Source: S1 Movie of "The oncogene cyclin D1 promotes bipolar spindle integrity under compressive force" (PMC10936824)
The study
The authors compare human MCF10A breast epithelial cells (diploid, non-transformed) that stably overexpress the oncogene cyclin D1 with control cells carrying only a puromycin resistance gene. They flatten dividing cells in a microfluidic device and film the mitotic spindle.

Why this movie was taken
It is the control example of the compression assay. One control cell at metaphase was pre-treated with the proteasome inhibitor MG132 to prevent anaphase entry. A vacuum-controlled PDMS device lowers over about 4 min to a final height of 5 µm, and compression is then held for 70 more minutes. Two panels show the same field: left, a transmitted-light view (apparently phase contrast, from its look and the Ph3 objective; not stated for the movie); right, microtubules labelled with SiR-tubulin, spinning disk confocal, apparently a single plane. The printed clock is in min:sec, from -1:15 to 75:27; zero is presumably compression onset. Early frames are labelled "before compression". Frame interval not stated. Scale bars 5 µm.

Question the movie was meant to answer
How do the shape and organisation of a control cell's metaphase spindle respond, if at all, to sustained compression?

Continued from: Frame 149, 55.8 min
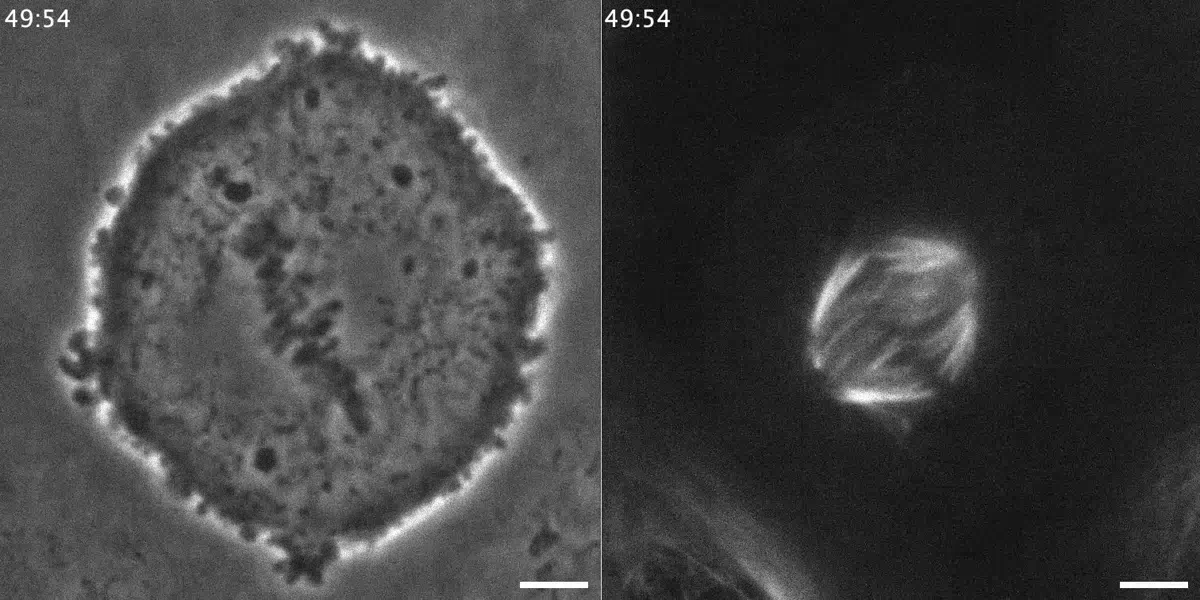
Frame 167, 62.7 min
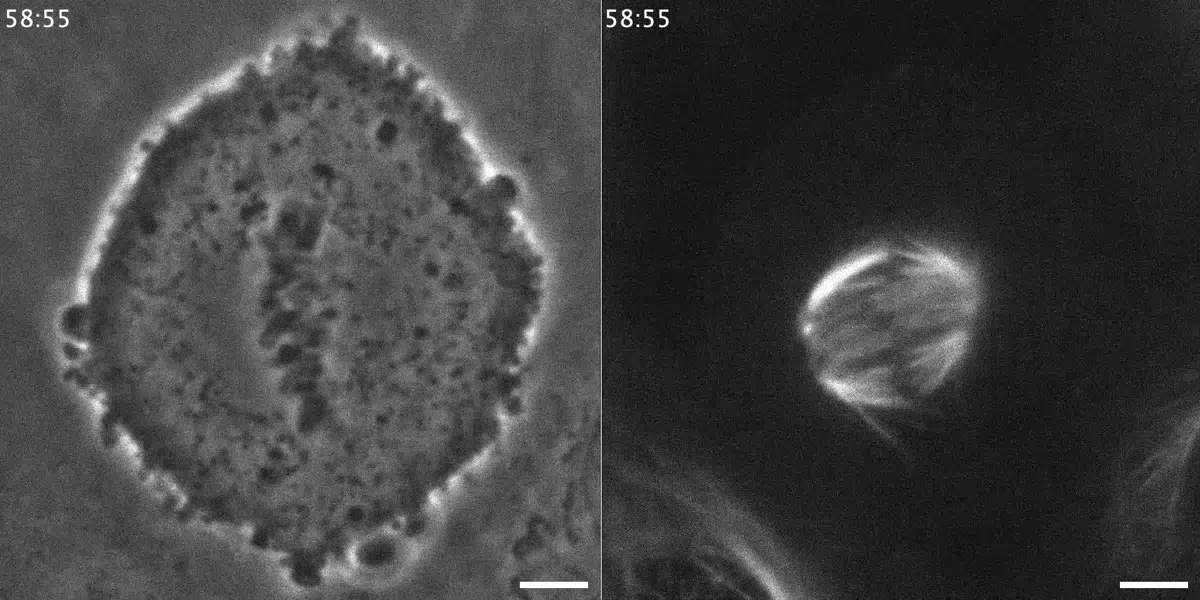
The whole spindle turns within the flattened cell while keeping both poles. From about 51:25 to 58:55 the chromosome plate and SiR-tubulin bundles rotate together by roughly 20°, while the cell outline does not. Cortical dynein pulling on astral microtubules could supply the torque, though cytoplasmic flow is another possibility. The spindle now lies more nearly across the cell's slightly longer axis, opposite to the long-axis alignment common in other cells, so cell shape alone does not explain the turn.

The plate straightens, and by 58:55 the protruding edge chromosome has compacted into line, so my concern about its attachment weakens. There is still no anaphase. Size changes little, but flanking bundles at the pole facing the interphase neighbour stay about 3–4 µm apart, leaving that focus unrepaired. A fibre from this side, lengthening outward to about 5 µm beyond the flank, is probably astral.

Large blebs appear at different sites and mostly vanish within 90 s, so cortical repair still works.

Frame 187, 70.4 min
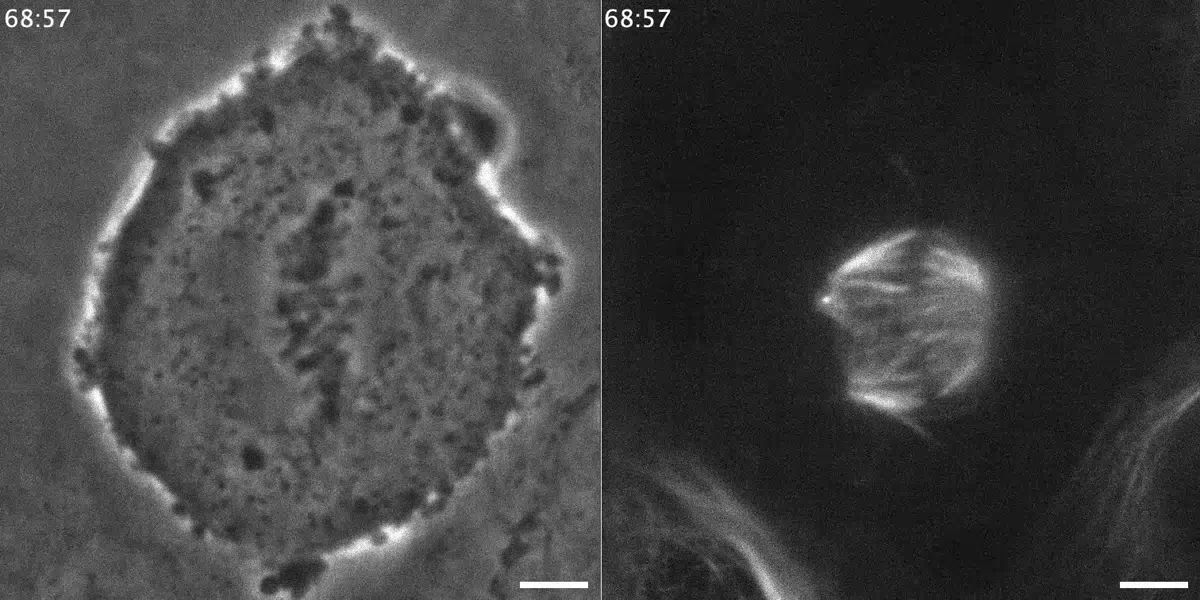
The pole facing the interphase neighbour is coming apart into two, while the spindle stays otherwise bipolar. Its flanking bundles drift from about 4 to 5 µm apart by 63:56, then sit roughly 7 µm apart from 67:27, and its edge turns from an arc into a notch. Several fibres now converge on the bright SiR-tubulin spot at one bundle end, which strengthens the centrosome reading; the other bundle has no such spot. Probably those minus ends have slipped from the centrosome as crosslinking fails under load, though a link outside the optical section remains possible. The opposite pole becomes broad and flat.

The spindle is at most slightly shorter and wider. Along one flank, the continuous arc breaks at the equator from about 65:26, so bundles of the two half-spindles meet there at an angle, perhaps because bridging fibres have thinned.

The chromosomes keep a single plate with no anaphase; the edge chromosome stretches outward again, so its compaction was temporary. The earlier turn does not clearly continue. Large blebs still come and go at a constant cell diameter.

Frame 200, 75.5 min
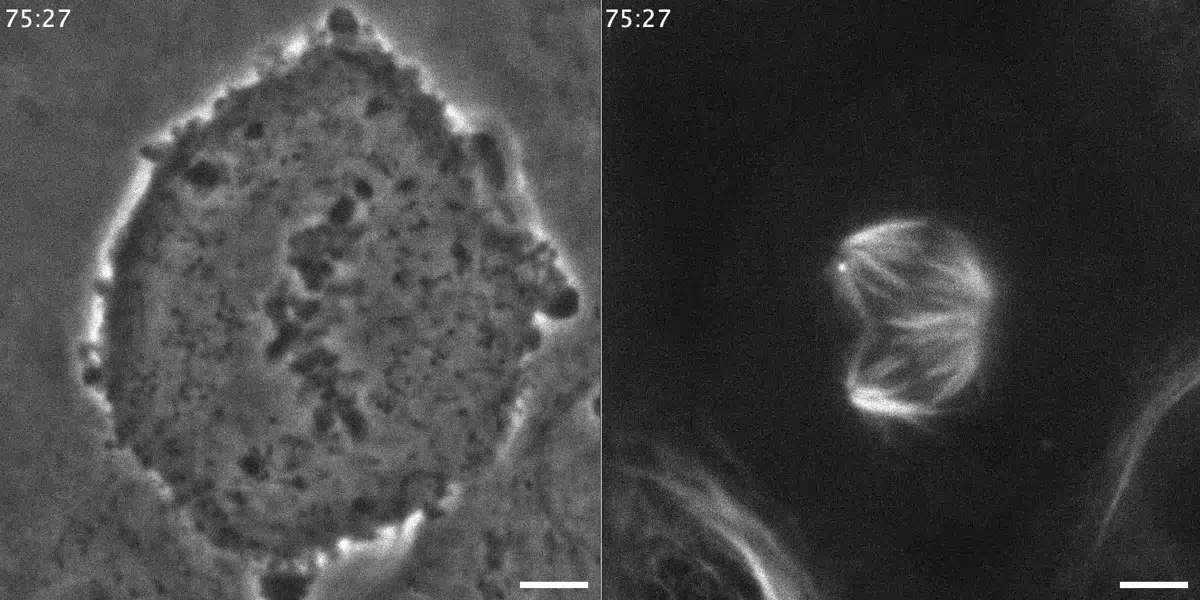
The spindle ends the movie with a roughly tripolar layout, because the pole that first faced the interphase neighbour has split into two foci. Its bundles move from about 7 to 9 µm apart, and from 70:57 to 73:27 the notch between them deepens. Each focus now gathers its own fan of SiR-tubulin fibres, while the opposite half keeps one blunt apex. This revises my simpler picture of bundles slipping off one centrosome. Only one focus has the bright spot, so the other is probably an acentrosomal cluster of minus ends or a pole fragment. A centriole marker would be needed to tell.

The chromosome plate follows the new geometry: its ladder becomes clumpier and it bows toward the notch, as expected if two poles on one side pull in diverging directions. The array is now broader than long, about 13 µm along the original axis and 15–16 µm across. There is no anaphase.

Blebs still form and retract within about a minute at constant cell diameter. The spindle thus first widened and lengthened, then slowly shortened and turned, and fractured late. Prolonged arrest can weaken poles, but the study's companion control cell, compressed to 4 µm without MG132, also splits one pole before entering a three-way anaphase. The drug is therefore not required for this kind of failure, and load is the likelier driver.

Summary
A metaphase spindle balances kinetochore pulling, microtubule sliding and minus-end crosslinking at its poles, while tubulin keeps exchanging. Before compression (-1:15), this rounded cell held a compact bipolar spindle of about 12 by 8 µm. By 5:48 the cell had flattened from about 19 to 32 µm across, and its spindle measured about 17 by 12 µm; the transition itself was not shown. Spindle width rose slightly until 8:48 and then eased back. From about 14 min the spindle slowly shortened, to about 16 µm by 22:20 and 15 µm by 44:53, while its width stayed near 12–13 µm and pole focus was gained and lost. It also turned within the cell by about 55° in two bouts, before 27:20 and from about 45 to 56 min. Chromosomes resolved into a ladder of rods in one plate by 27:20. Flanking bundles at the pole facing the first interphase neighbour separated from 30:52 and sat about 7 µm apart from 67:27. By 75:27 they formed two foci about 9 µm apart, opposite one blunt apex. No anaphase occurred, as expected under MG132. The cortex kept blebbing and recovering, and the flattened outline gained about 20% in area, mostly in the first half.

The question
The control spindle responds in three steps: it widens and lengthens early, then slowly gives back length while turning and loosening its bundles, and finally one pole splits, giving a roughly tripolar layout. The movie answers the descriptive question clearly for this cell. Frames at -1:15 and 5:48–8:48 show the expansion, 13:49–58:55 the shortening and turning, and 67:27–75:27 the split. Whether load causes the split is only partly answered. The companion control without MG132, compressed to 4 µm, also splits one pole by about 47 min and then divides three ways, so the drug is not required. Other flattened cells also often split poles (PMC7423972). The companion cyclin D1 cell stays bipolar through 76 min while shortening similarly, so slow shortening alone does not force a split. No uncompressed arrested cell is shown. The hidden compression phase, apparently single optical plane and missing centrosome marker limit the mechanism, and single cells cannot show what is typical.

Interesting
1. One pole splits unequally: only one of its foci carries a bright SiR-tubulin spot. The other may be an acentrosomal cluster of minus ends or a fragment of pericentriolar material. The split is clear, its origin uncertain. In other long-arrested human cells, extra poles followed scattering of chromosomes from the plate (PMC3149067); no such scattering is seen here before the pole opens, which makes cohesion loss a less likely start. Centrin, pericentrin and NuMA labelling in z-stacks, with uncompressed MG132 controls, would test this.

2. Spindle and plate turn together by about 55° while the cell outline does not, and the spindle ends up across the cell's slightly longer axis. Cortical dynein may pull on astral fibres, or cytoplasm may flow. The turn is clear, its cause a guess. Dynein or LGN inhibition, with particle tracking for flow, would separate them.

3. Blebs keep forming and mostly vanish within about 90 s, while the cell's outline slowly gains area. The cortex may be failing and healing locally under raised pressure, and the spread could reflect cortical relaxation, swelling or slow settling of the device. The cycling and the spread are clear, their mechanisms uncertain. LifeAct and myosin imaging with cell-height measurement, plus mild myosin inhibition, would test this and whether cortical tension affects pole splitting.

